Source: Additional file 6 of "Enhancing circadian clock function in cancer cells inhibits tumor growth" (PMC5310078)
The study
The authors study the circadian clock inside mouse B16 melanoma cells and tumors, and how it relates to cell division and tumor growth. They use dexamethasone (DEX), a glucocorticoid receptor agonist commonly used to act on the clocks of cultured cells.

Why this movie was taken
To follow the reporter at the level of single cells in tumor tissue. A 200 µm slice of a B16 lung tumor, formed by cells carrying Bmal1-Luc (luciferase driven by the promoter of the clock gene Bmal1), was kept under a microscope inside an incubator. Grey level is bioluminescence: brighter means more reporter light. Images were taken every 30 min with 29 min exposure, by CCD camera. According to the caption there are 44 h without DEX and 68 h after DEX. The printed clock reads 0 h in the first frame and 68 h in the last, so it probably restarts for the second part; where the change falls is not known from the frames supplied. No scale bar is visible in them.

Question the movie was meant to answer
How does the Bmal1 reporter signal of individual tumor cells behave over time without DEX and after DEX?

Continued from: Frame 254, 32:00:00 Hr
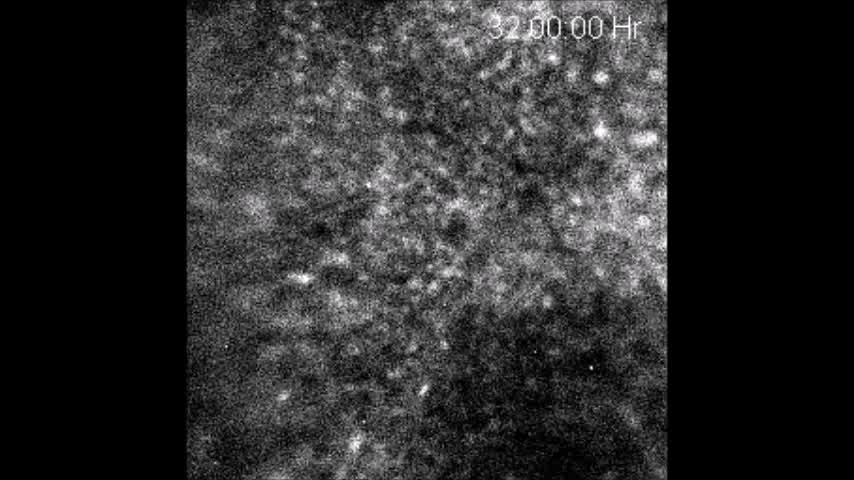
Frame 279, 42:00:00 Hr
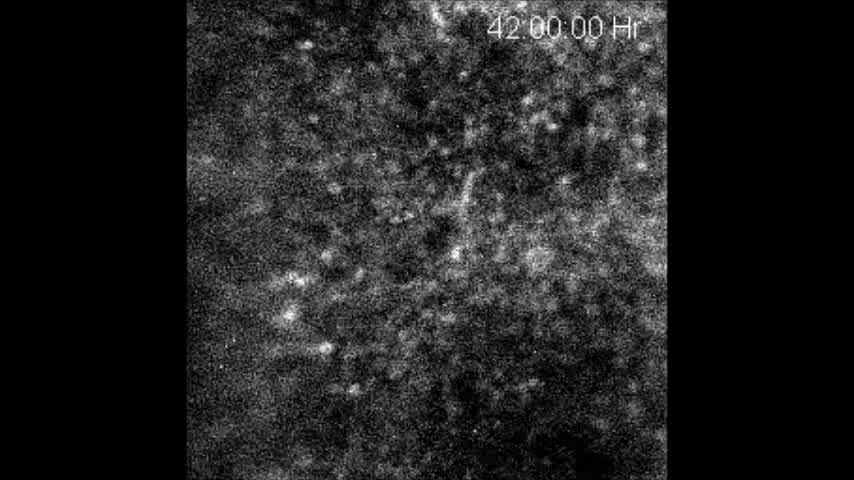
The tumor cells complete a second shared rise and begin a second collective fall. Light is highest at about 33-35 h in nearly every part of the field, then declines through 37-42 h. Recovery followed by another decline argues strongly against simple depletion or death, and fits REV-ERB again restraining Bmal1 transcription in partly aligned cells as existing luciferase decays. The two peaks, at about 17-18 h and 33-35 h, lie only some 17-18 h apart, shorter than the roughly 24 h of Bmal1-luciferase rhythms in mouse fibroblasts (PMC2265523). Recovery of luciferin supply or a reset transient may have delayed the first peak, so one interval does not give the period.

Single cells again depart from the population. Strong sources in the side group fade by 35-37 h, while a small cluster in the upper tissue toward the side group emerges by 37-39 h and others appear in the lower tissue by 39-42 h. These could be phase-delayed cells or cells entering focus. A thin line of emission beside the round area, clear from 39 h, is probably an elongated cell or a row of cells; its cause is unclear.

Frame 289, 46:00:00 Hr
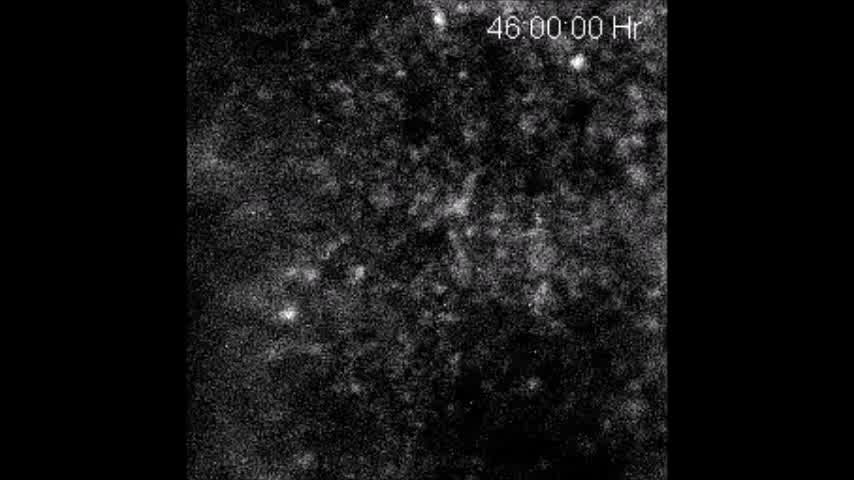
The tumor cells carry on their second collective fall, and most of the slice dims each hour from 42 to 46 h. With REV-ERB presumably still holding Bmal1 transcription down, luciferase is lost faster than it is replaced. Output is lowest so far in this fall at 46 h, about 20 h after the previous trough at 25-27 h, but only a new rise can fix the minimum.

Cells losing light include the small cluster in the upper tissue toward the side group, the source just below the round dark area, and one lower source that fades from 44 h to a faint streak. Others oppose the trend: a source in the upper tissue emerges at 44 h and is strong by 45 h, one at the upper edge becomes brighter and more compact, and another in the lower tissue strengthens. Substrate is therefore not exhausted, and alignment remains partial, although cells rounding up or entering focus could contribute.

The thin line brightens at its end nearest the round area while the far end fades, favoring several cells or a moving cell over one static cell.

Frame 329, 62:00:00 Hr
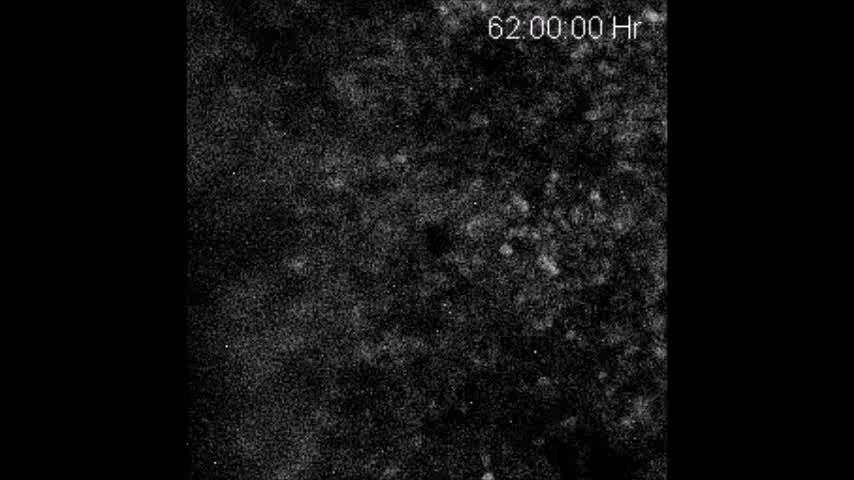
The tumor cells reach a second trough and then recover, but much more weakly than before. The second fall continues to about 50 h, roughly 25 h after the previous trough, which fits a circadian return of Bmal1 transcription better than the shorter interval between the first two peaks did. Displayed light then doubles to a high near 57-59 h and loses about a quarter by 62 h.

Much of that high is not reporter. Most of the rise at 55-57 h is an even step added across the field, and the round dark area brightens and darkens with it, so background accounts for a large part. Cells themselves stand out from their surroundings only about 30% more at 58 h than at 50 h, and far less than at either earlier peak, so the third rise in Bmal1 promoter activity is probably real but small. Cells drifting out of phase would damp the summed rhythm, as would luciferin loss or fewer live cells.

Individual cells support incomplete alignment. The strong upper-tissue source is lost by 49 h, one in the side group is brightest at 51-54 h, while the slice is still near its trough, and several between the round area and side group emerge or strengthen from 54 to 62 h.

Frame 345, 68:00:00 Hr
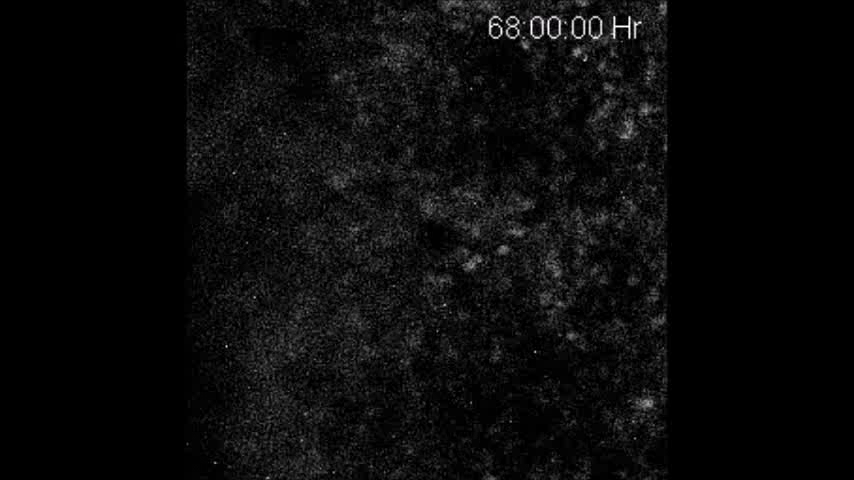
The tumor cells enter a third shared decline, as light across the slice eases by about a third from 62 to 68 h and cells stand out less from their surroundings. REV-ERB repression of Bmal1 with ongoing luciferase turnover would explain it, though part of the loss is in the diffuse haze, where background contributes, and slow substrate loss could add. No later trough is recorded, so this cycle is incomplete.

Individual cells still disagree. Of the bright pair between the round area and the side group, one is largely lost by 68 h and the other keeps about half its light. The source at the lower edge peaks at about 64 h and is down to a third by 68 h. Meanwhile a cell beside the round area emerges from about 65-66 h, and sources in the upper and lower side tissue strengthen or become more compact from 65 h. Death or depletion alone would not produce these gains, although focus changes could.

Overall, cells fluctuated out of step before DEX, then showed a shared, damping rhythm with intervals of roughly 17-25 h afterward. This suggests partial alignment, but the different field prevents same-cell comparison.

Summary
B16 tumor cells in a lung tumor slice report Bmal1 promoter activity through luciferase. In the known mammalian clock, REV-ERB represses Bmal1 and ROR activates it (PMC2265523), producing a roughly daily rhythm that luciferase light follows with some lag. Without DEX (0-44 h), the cells emitted little light. After an early decline, mostly in the first 3 h, small groups brightened and faded at different times. A source beside the dark gap was lit at 0-7 h, undetectable at 11-14 h and brightest at 28-29 h; a central one was lost at 9-17 h and returned at about 25-36 h; a small upper one stood out at about 31-40 h. From 36 to 44 h the whole slice brightened, partly as background.

In the part titled +DEX, the field began near display black. Cells across most of the slice brightened together from 4-5 h to a peak at 17-18 h, fell to a trough at 25-26 h, peaked again at 33-35 h, reached a second trough near 50 h, made a much weaker third rise at 57-59 h, largely inflated by background, and declined to 68 h. DEX probably aligned their clocks through the glucocorticoid receptor and Per1, neither of which was imaged. The later damping could reflect drifting phases, luciferin loss or declining health.

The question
Partly answered. Without DEX, individual sources were weak and changed out of step. Two places went from lit to undetectable and back about a day later (0-36 h), but none showed a repeated cycle. After DEX, most of the tissue rose and fell together for about two and a half cycles (rise 5-17 h, fall 18-25 h, second rise 28-34 h, fall 36-50 h, weak third rise to 58 h). Nearly all parts of the field reached the first peak, first trough and second peak within about 2 h of one another, though scattered light helps blur regional differences. Intervals between peaks were about 17-18 and 23-24 h and between troughs about 25 h, so the period is uncertain. Several cells still ran against the population. The movie cannot show whether DEX started, strengthened or only aligned rhythms: the field changed, no vehicle-treated slice is shown, and the first cycle after handling can be distorted by transient light changes.

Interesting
1. Cells stood out from their surroundings several times more strongly at the peaks after DEX (17 and 35 h) than at any time before. Fixed camera specks have similar strength in both parts, so display gain alone is an unlikely cause, although the black level may differ. Alignment alone should redistribute light in time without raising its average, so cells may also have increased Bmal1 transcription or oscillation amplitude. Low to moderate confidence: fresh luciferin or a new field could explain it. Test: vehicle change with the same field and luciferin, plus a constitutive luciferase.

2. Some cells shone when their neighbors were dim, such as the source opposite the side group at 23-28 h and one in the side group at 51-54 h. They may resist resetting, run at another period or follow division. Moderate confidence that they differ, low about why. Test: track cells with a nuclear marker, a cell-cycle reporter and a receptor antagonist.

3. The side group stayed brighter than the lower tissue through much of the DEX part. Oxygen, viability or tumor-cell density may vary regionally and affect reporter output. Moderate confidence in the pattern, low in its cause. Test: stain the slice afterward for tumor cells, hypoxia, death and vessels.

